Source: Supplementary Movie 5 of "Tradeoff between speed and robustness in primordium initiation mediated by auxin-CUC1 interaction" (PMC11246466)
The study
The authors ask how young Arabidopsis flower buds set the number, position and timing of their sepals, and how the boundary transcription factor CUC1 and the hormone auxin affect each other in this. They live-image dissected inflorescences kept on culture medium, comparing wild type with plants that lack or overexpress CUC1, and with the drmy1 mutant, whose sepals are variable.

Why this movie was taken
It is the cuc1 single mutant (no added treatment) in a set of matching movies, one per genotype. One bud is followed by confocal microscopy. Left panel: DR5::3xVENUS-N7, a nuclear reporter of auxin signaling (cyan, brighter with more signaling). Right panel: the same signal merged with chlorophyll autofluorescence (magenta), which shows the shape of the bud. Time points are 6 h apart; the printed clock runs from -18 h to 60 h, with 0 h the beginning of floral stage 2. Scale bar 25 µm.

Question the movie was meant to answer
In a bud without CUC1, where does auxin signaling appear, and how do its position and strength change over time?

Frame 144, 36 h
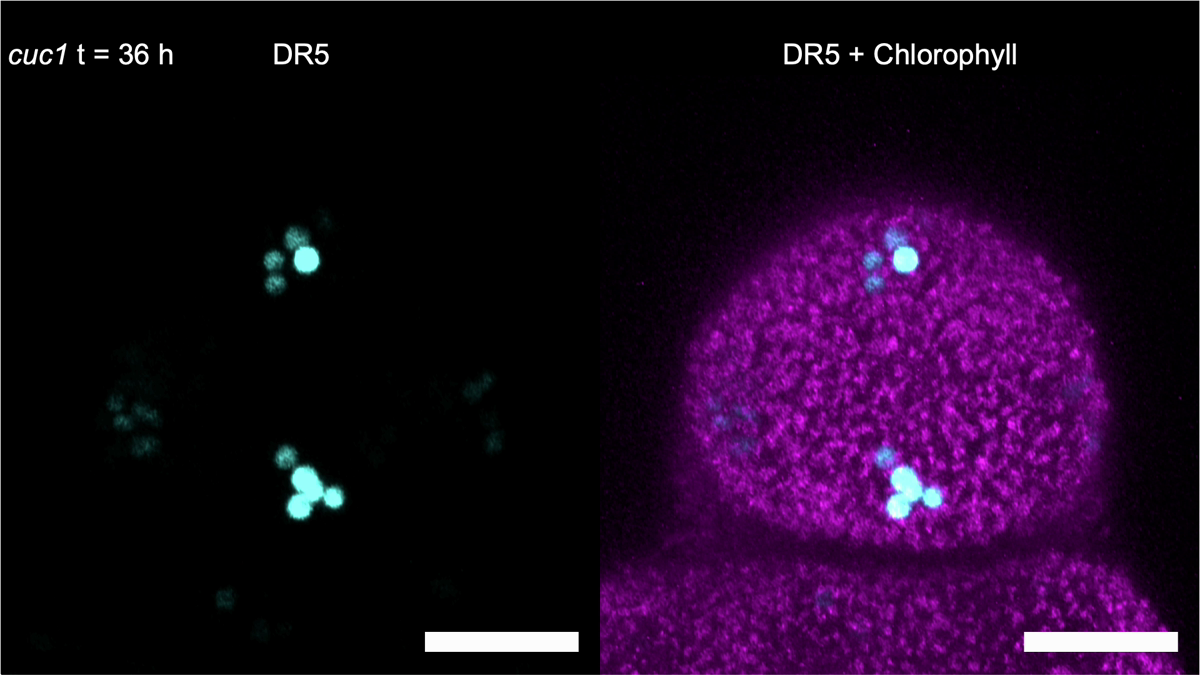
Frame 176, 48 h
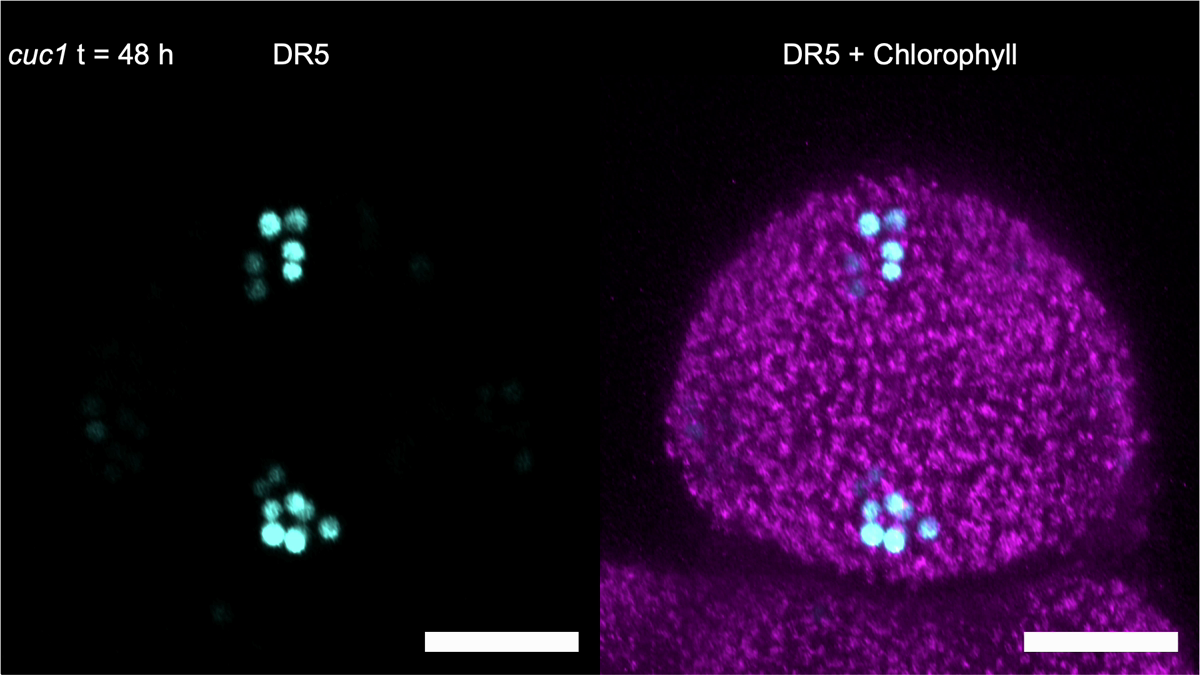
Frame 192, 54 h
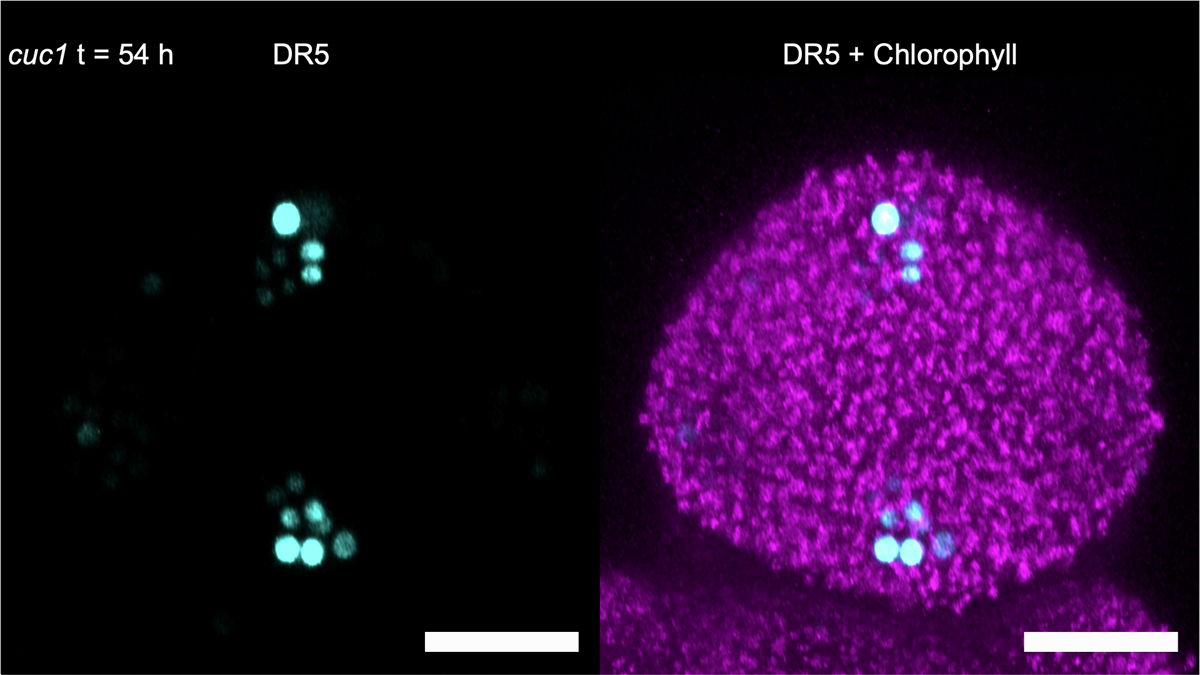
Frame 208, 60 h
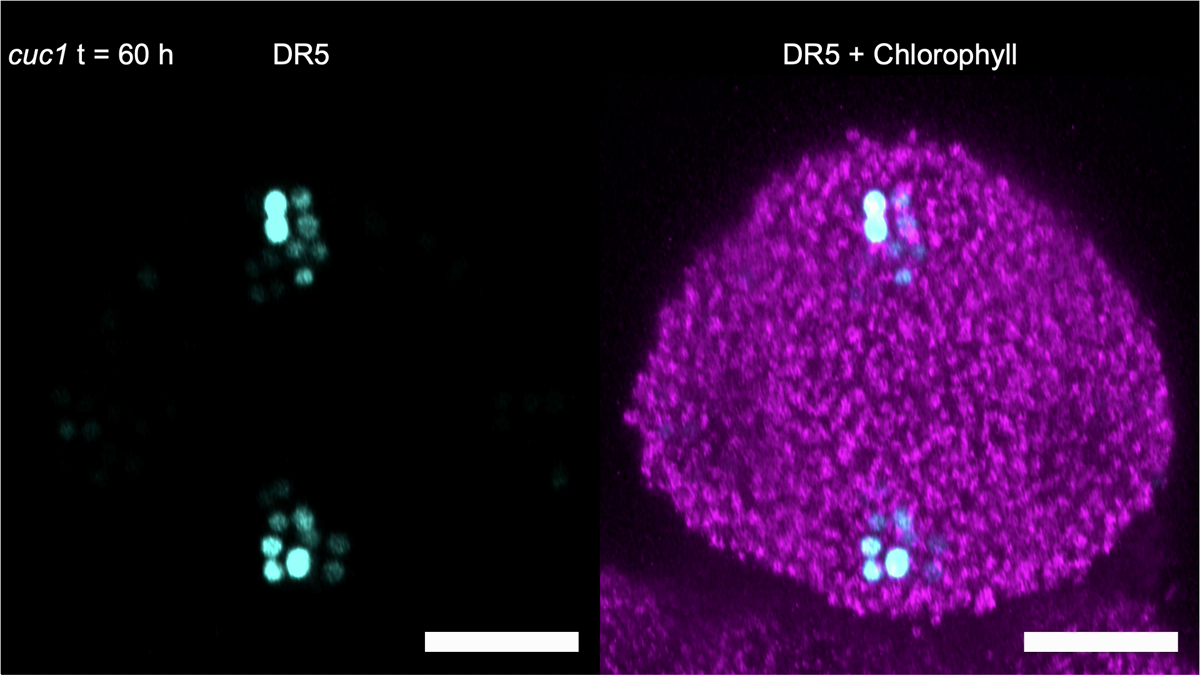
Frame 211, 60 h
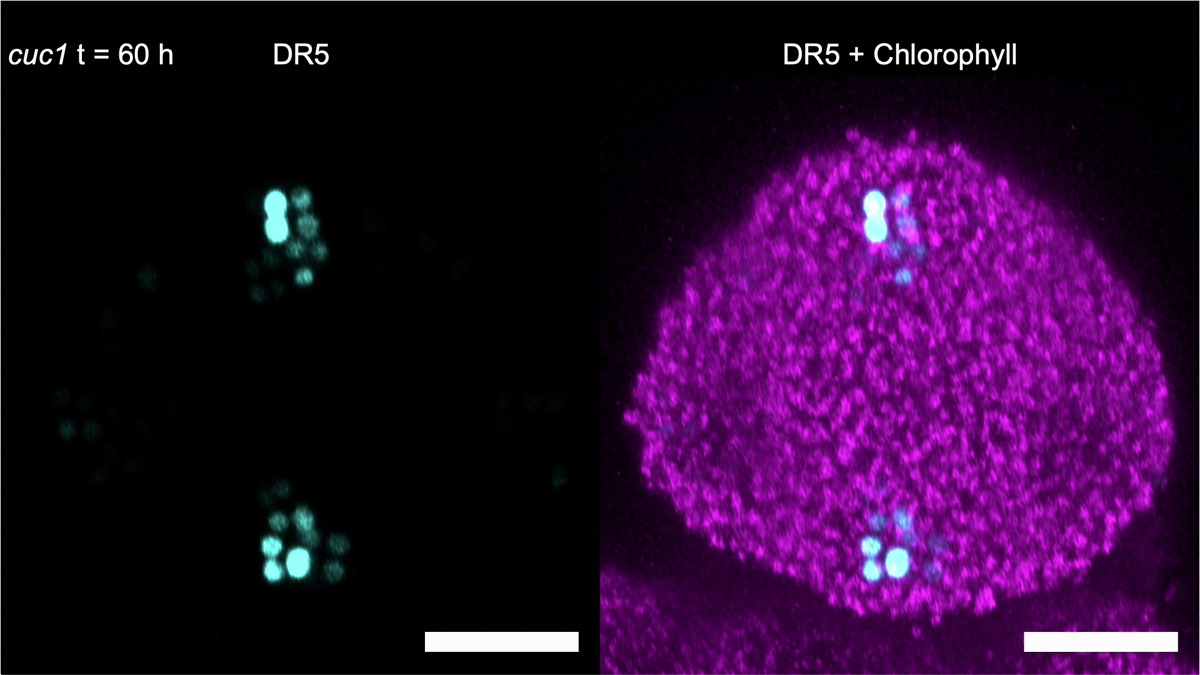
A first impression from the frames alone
Sister cells that start equally dim diverge, and one becomes the auxin-response peak. Seen: two similarly dim nuclei, apparently daughters of one moderate nucleus, lie at the rim side of the outer focus at 42 h. By 48 h one is very bright and the other moderate. By 54 h the first is large and the brightest in the focus, while the other is a dim, diffuse patch. By 60 h the first has become two intensely bright nuclei and the second two dim ones. Inference: sisters should inherit similar Venus, so divergence within about 6 h points to unequal new DR5 output. The cause could be directed auxin flux, unequal sensitivity or expression noise. The losing sister seems to enter mitosis first, so cell-cycle state may contribute. Such a choice between sisters could set which cell becomes the sepal tip.

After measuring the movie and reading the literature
Two sister cells drift apart in auxin response
In one Arabidopsis flower bud lacking CUC1, two nuclei that look like fresh sisters start with nearly equal auxin-reporter signal, both brighten, and one outpaces the other to become the brightest spot of the future outer sepal; this was seen in 1 of the 10 likely sister pairs looked at.

Three tests that would decide the cause could not be run: membrane or 3D tracking of kinship, a dual or ratiometric reporter, and PIN1 imaging. What follows is one event in one bud.

The reported event is real. In the incipient outer sepal of this cuc1 bud, one moderate nucleus at 36 h is replaced at 42 h by two smaller ones. Their summed signal (50k) is close to that of the presumed mother (56k), and they are nearly equal, 23k and 27k. This fits a division that split an existing pool of Venus.

Six hours later the left nucleus, slightly the dimmer at first, has at least 111k with a fifth of its pixels clipped, and the right one 64-67k. At 60 h, after both have divided, the left lineage holds at least 296k and the right about 104k. Clipping caps only the brighter one, so ratios of 1.7 and about 3 are lower bounds. Frames within a time point are identical.

Two parts of the first description change. The other sister did not lose: it rose about 2.5-fold by 48 h and its lineage nearly fourfold by 60 h. And its diffuse look at 54 h is most likely mitosis, when a nuclear reporter spreads through the cell; a similar patch in the inner focus is followed by two bright nuclei. The 54 h contrast is exaggerated, but the gaps at 48 and 60 h remain.

A choice of the sepal tip is not supported. Of 10 likely sister pairs in this bud, WT and drmy1 cuc1, 1 diverged. Among the other 9, 3 are firm, 2 partial and 4 too clipped to tell, so rarity is suggested rather than shown. One other neighbour pair in the same focus also diverged, kinship unknown. The peak moves outward with time, but the sisters lie side by side, so this does not predict the winner.

The source paper's Fig. 4g shows this bud at 36 and 54 h, without comment on sisters; its model lets daughters inherit equal auxin. The nearest paper opened reports that DR5 in single floral meristem cells is always stochastic and should be read only by neighbourhood. Divergent daughters are also known for ATML1. What is left as new is one time-resolved example. DR5 heterogeneity is the likeliest account (about 60%); directed transport or local competition stays open (about 25%).

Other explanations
1. Directed auxin flux towards one sister, or local competition: about 25%; untested. For: the brightest nucleus passes from a first cell (18-24 h) to a second (30-42 h) to this sister (54-60 h) while former peaks fade; neighbours nearly equal at 24 h (62k, 67k) are 47k and at least 123k at 30 h. The paper's model has up-the-gradient transport. Against: the sisters sit side by side at similar height (y 226/222, 221/218), so an outward shift does not predict the winner; no PIN1 in this bud.
2. Mitotic dilution alone: about 5%. Against: the gap exists at 48 h before the patch and at 60 h after both divided. It does contribute at 54 h.
3. Depth or projection: about 3%. Similar nuclear size at 42 and 48 h and a reversal of order argue against it; no z-stack to test.
4. Not sisters: about 10%, overlapping the above; the divergence would then be between neighbours.
5. Clipping, scaling, codec: rejected as cause; clipping caps only the brighter one and makes ratios lower bounds.

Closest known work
Nearest: PMC12092670 (opened, passages): DR5 in the Arabidopsis floral meristem is stochastic in individual cells, mainly intrinsic, averaged across neighbourhoods. Left as new: one presumed sister pair followed over 18 h in cuc1, starting near-equal and diverging. I saw no sister tracking in the passages read, but did not read the whole paper.
PMC5333958 (opened, passages): two daughters of a sepal cell take different fates as ATML1 fluctuates. Same kind of event; different gene, later stage, giant-cell fate.
PMC11246466 (source; passages and Fig. 4): noisy DR5 patches in drmy1, and model daughters inheriting equal auxin.
PMC4071828: seen in search only, not opened.

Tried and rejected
Pairs scored, by eye for kinship: 10 including the focal one; 1 diverged. Firm comparisons (3): left outer pair of this bud, ratio 1.1-1.3 from 30 to 48 h; former-peak pair of this bud, about equal at 48 h (clipped), 1.3-1.4 at 54 h, lineages 51k and 39k at 60 h; a centre pair in drmy1 cuc1, similar from 36 to 60 h. Partial (2, drmy1 cuc1): a rim pair with means 225/216 at 42 h and 253/249 at 48 h, both clipped later; a right pair near the cap. Uninformative through clipping (4): this bud's inner pair and three WT pairs.
Results against my reading: the second diverging neighbour pair in the same focus (24 to 30 h), kinship unknown, against divergence being rare; the stable pairs, against noise being large in every cell; the fitted flux of the dimmer sister fell from 67k to 47k at 54 h, so signal was not fully conserved in the patch, though spread below threshold, depth and overlap could explain this.
Methods dropped: unclipping at 30-42 h and 54 h (amplitude hit the fit bound); bud midline (chlorophyll mask ran to the panel edge).

